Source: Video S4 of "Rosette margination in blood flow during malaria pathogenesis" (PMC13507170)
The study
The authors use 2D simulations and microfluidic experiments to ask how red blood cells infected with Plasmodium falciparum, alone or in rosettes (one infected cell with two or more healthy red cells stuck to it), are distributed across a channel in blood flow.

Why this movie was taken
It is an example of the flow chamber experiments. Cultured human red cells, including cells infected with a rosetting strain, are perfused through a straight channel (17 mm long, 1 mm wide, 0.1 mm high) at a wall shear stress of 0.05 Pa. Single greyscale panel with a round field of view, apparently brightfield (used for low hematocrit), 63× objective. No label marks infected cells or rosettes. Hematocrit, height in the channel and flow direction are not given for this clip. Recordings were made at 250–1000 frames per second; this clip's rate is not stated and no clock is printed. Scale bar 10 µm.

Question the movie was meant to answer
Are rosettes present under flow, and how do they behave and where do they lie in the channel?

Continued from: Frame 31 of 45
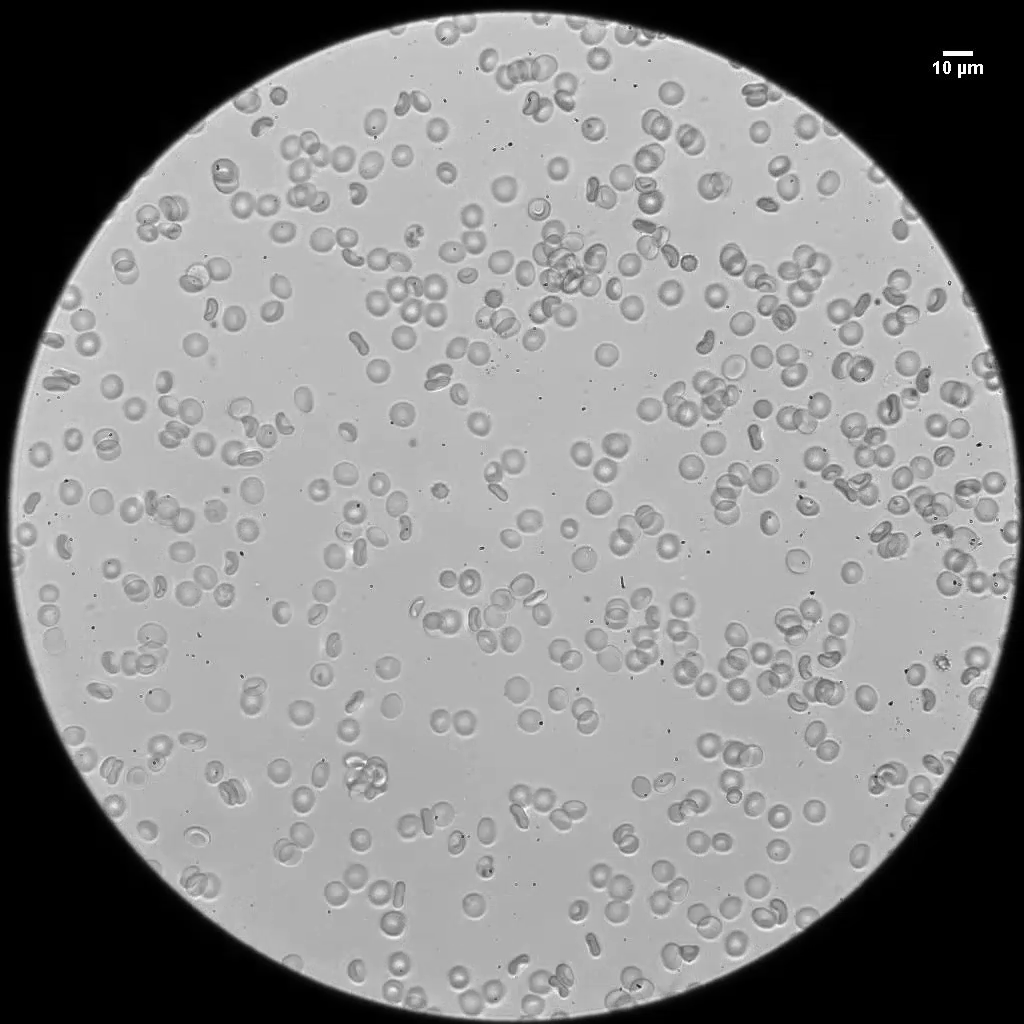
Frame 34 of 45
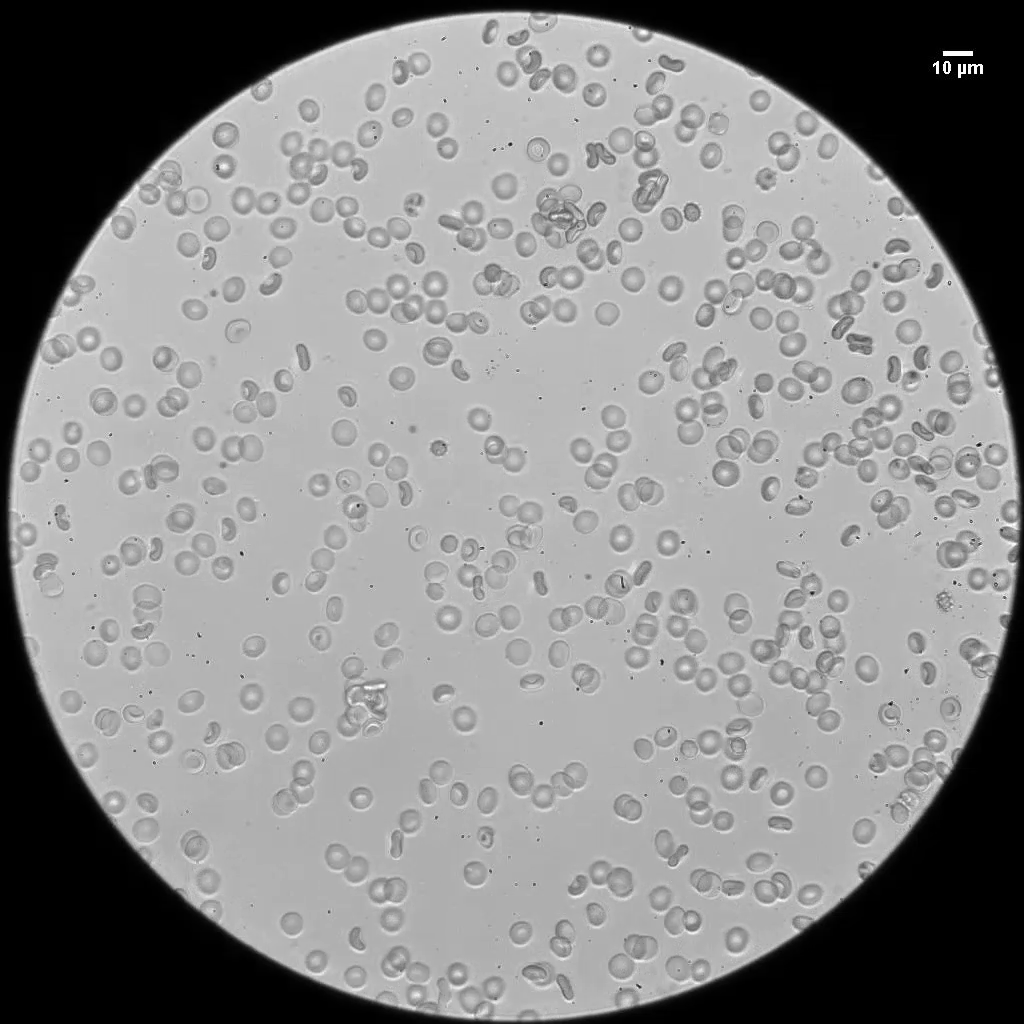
The first rosette candidate, high in the field, drives through the slow discs that had hidden its members and regains a clear shape. It advances about 18 µm and tightens into folded cells around a dense core, while several discs drop to its trailing edge. The core therefore did not visibly fall apart in that crowd, which supports bonds among these cells.

The second candidate, in the lower field, moves about 23 µm intact. Its rounded knot opens into a square-sided ring of mostly edge-on cells, as flexible cells joined at shared contacts would probably do when shear turns them.

To the right of the first, separate cells converge into a compact folded clump. Whether they adhere or only cross flow layers is unknown.

Near the right edge, an apparent single disc turns to reveal two edge-on cells flank to flank, suggesting a rouleau-like pair. In the upper right, the pale cell leaves the disc it overlapped, and the crenated cell swings face-on again.

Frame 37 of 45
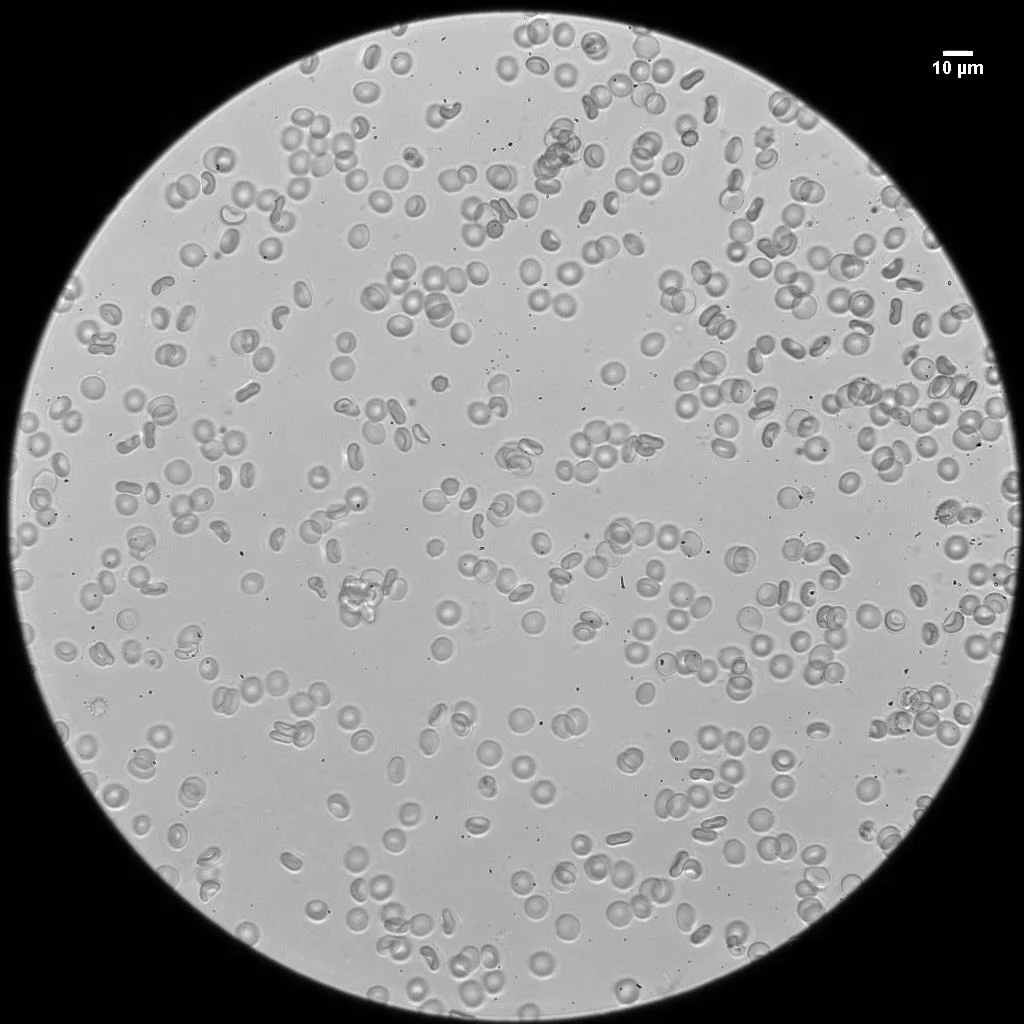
The second rosette candidate, left of the field centre, stays whole while shear folds it back on itself. Its square-sided ring closes into a compact, lobed knot as it advances about 35 µm, outrunning the first candidate (about 20 µm) and many single cells. A faster layer farther from the floor would explain this, but a bulky cluster near the floor also reaches up into faster fluid than a flat disc does, so speed alone does not give its height. The free cells now touching its right flank may be only overlap.

The first candidate also keeps its dense core but draws out along the flow, with an edge-on cell at its rear.

The folded clump beside it opens into overlapping discs, so crossing or loose stacking now seems likelier than a firm rosette. Two smaller groups, right of centre and farther to the upper right, turn from overlapping faces to edge-on cells lying flank to flank while moving about 15 µm. Turning together fits rouleau-like stacks, which need no parasite, but aligned rotation in shear remains possible.

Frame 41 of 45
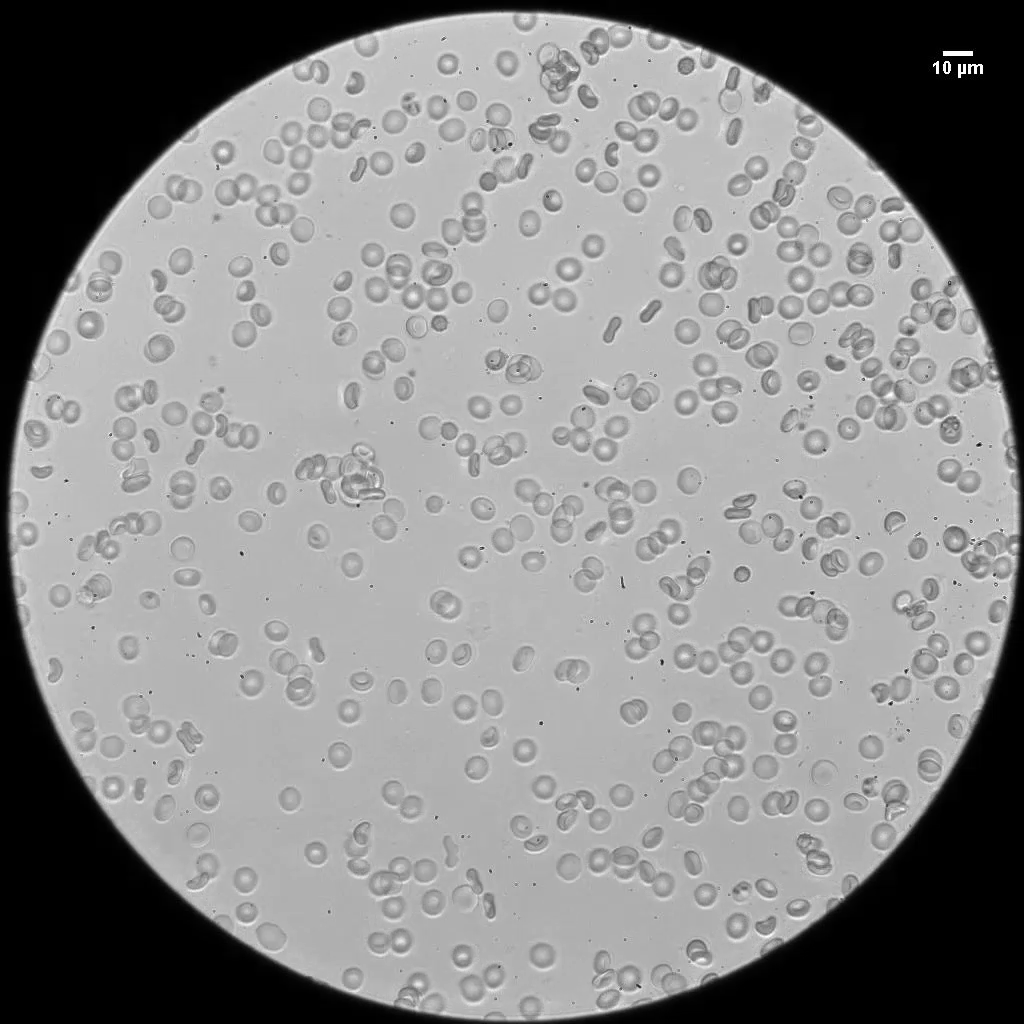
The second rosette candidate, left of centre, drives on through slower cells without losing its core. It advances about 38 µm, against about 25 µm for the first candidate and 2–3 µm for the slowest discs. Its lobed knot opens into folded cells splayed around a dense centre. It looks larger, but several flanking cells were already ahead and have simply been overtaken, so overlap, not new adhesion, probably explains the gain.

The first candidate, now near the top edge, gathers from its drawn-out form into a rounded tangle. A gap opens behind it, so its edge-on rear cell was probably never firmly held.

The two small flank-to-flank groups, right of centre and in the upper right, travel about 17 µm and swing back to overlapping faces, still bunched. This repeated turning together strengthens the rouleau-like reading.

All cells stop and restart together, keeping even their orientations, so the pauses here are repeated frames, not changes in flow or arrests by adhesion.

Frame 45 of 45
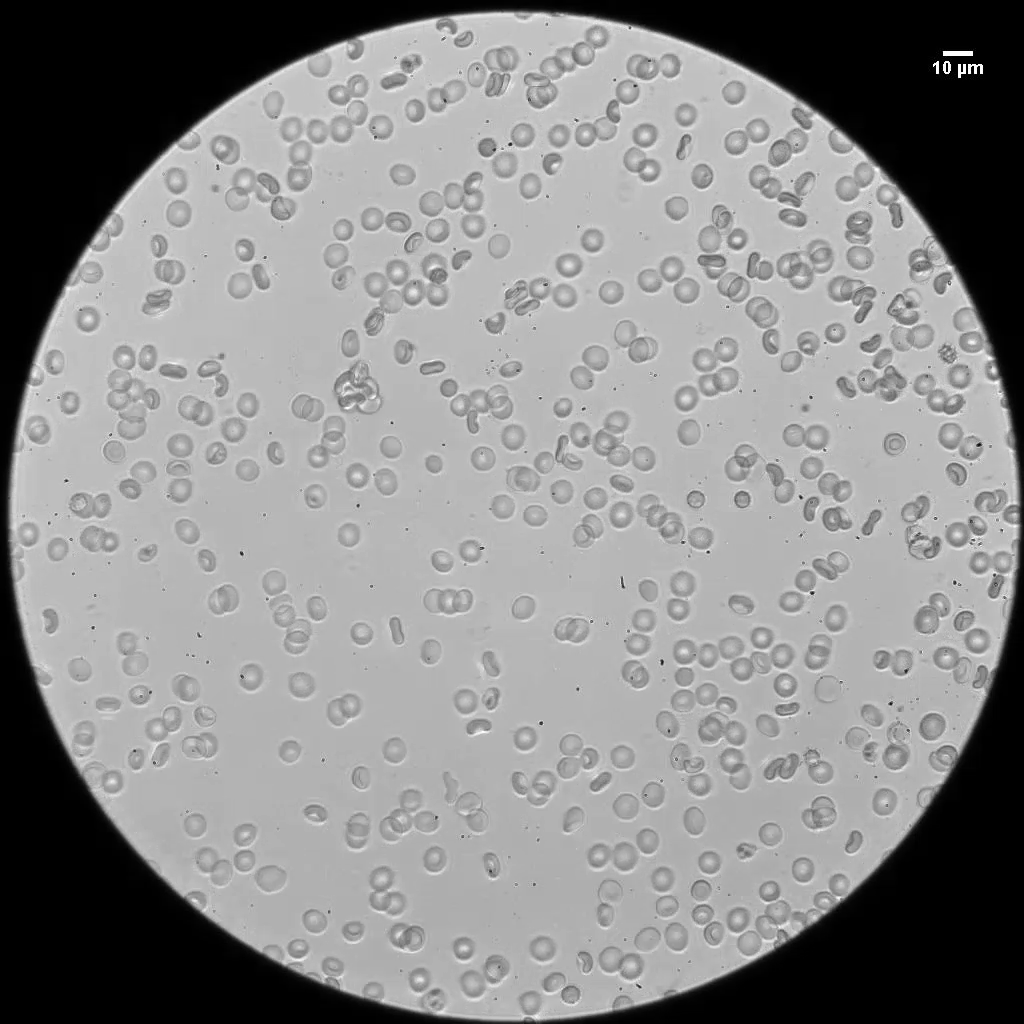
The second rosette candidate ends the movie as a compact cluster, its core still together while shear strips its apparent neighbours. It advances about 30 µm with almost no sideways drift, its splayed cells gathering into a knot of folded cells. Several cells that flanked it now trail behind, so its larger appearance was mostly overlap. The first candidate is still clumped when last seen at the top edge, before flow carries it out.

Near the right edge, a crumpled, granular cell advances about 25 µm with a disc still against it, resembling the trio that left the field earlier; one short track cannot prove adhesion. Just above the field centre, a tight group of overlapping faces turns into flank-to-flank, edge-on cells over about 24 µm, while an edge-on pair to the right opens into overlapping discs. Both fit tumbling rouleau-like stacks, which need no parasite. The slowest discs move only about 2 µm.

The movie therefore shows rosette-like clusters surviving this shear and travelling with the flow. It cannot confirm infected centres or show margination, because neither cell height nor distance from the side walls is known.

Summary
Laminar flow carries human red cells past the chamber wall and tests their contacts with shear. From frame 2 to frame 45, cells travel toward the top of the field; frame 1 is the same moment as frame 45, shown out of sequence. No clock is printed, some frames repeat and the rest are unevenly spaced, so only frame numbers and relative speeds can be given. Most trackable cells fall into two groups: face-on discs that creep, and cells that tumble along at 2–3.5 µm per smallest frame step.

Three rosette-like clusters outrun both. The first large one crosses from the lower edge (frame 2) to the top (frames 41–43) at about 4.4 µm per step, and the second enters at frame 26 and moves at about 6.1. Each repeatedly changes between a knot and a splayed form, as flexible cells bound at shared contacts probably would. A smaller one, a granular cell with two discs, keeps the same partners from frame 2 until it leaves at frame 19. Most other groups separate as cells at different heights pass.

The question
The movie answers the question partly. Rosette-like clusters are present under flow: the first keeps its core over about 310 µm and the second over about 195 µm, with only about 7 and 5 µm of sideways drift, in opposite directions. They travel freely, turn, deform and outlast passing overlaps. The small trio does so over about 160 µm and best fits the study's definition, because its central cell carries a dark granule, probably hemozoin, that moves with it. This supports adhesion that withstands the stated 0.05 Pa, as in another flow assay at 0.05–0.1 Pa (PMC3774797). True rosettes remain unproven without a parasite label.

Where they lie is not answered. The field spans about 340 µm of the 1 mm width, and the side walls and cell heights are not shown. A large cluster near the floor could outrun flat discs, and even a near-floor position could reflect settling instead of margination.

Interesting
1. Creeping discs. Some discs stay face-on and advance only about 16–22 µm between frames 12 and 45, with few cells at speeds between theirs and the tumbling cells'. Settled cells could be sliding on a thin fluid film, or weak adhesion could slow them. Inverting the chamber or changing its coating would separate these.

2. Rouleau-like groups. Small groups in frames 37–45 turn together between flank-to-flank and overlapping views. Parasite-independent stacking could be mistaken for rosetting. I am moderately confident they stack, though common rotation is possible. Uninfected controls, removal of plasma proteins or other aggregating macromolecules, and DNA staining would test this.

3. Slow single cells with dark granules. Two small cells (frames 7–14) and another (frames 34–45) carry a dark granule that moves with the cell. They cover about 1.4–2.9 µm per step, slower than all three clusters. If they are infected, they may travel closer to the floor than rosettes do, but size alone could explain the difference and three cells are few. DNA staining with height-resolved imaging would test this.

4. Flexible clusters. Both large cores survive repeated rearrangement, perhaps because pliable outer cells spread the load around a stiff centre. Cohesion is well supported; this mechanism is a guess. Raising shear with heparin or with stiffened uninfected cells would test bond type and flexibility.

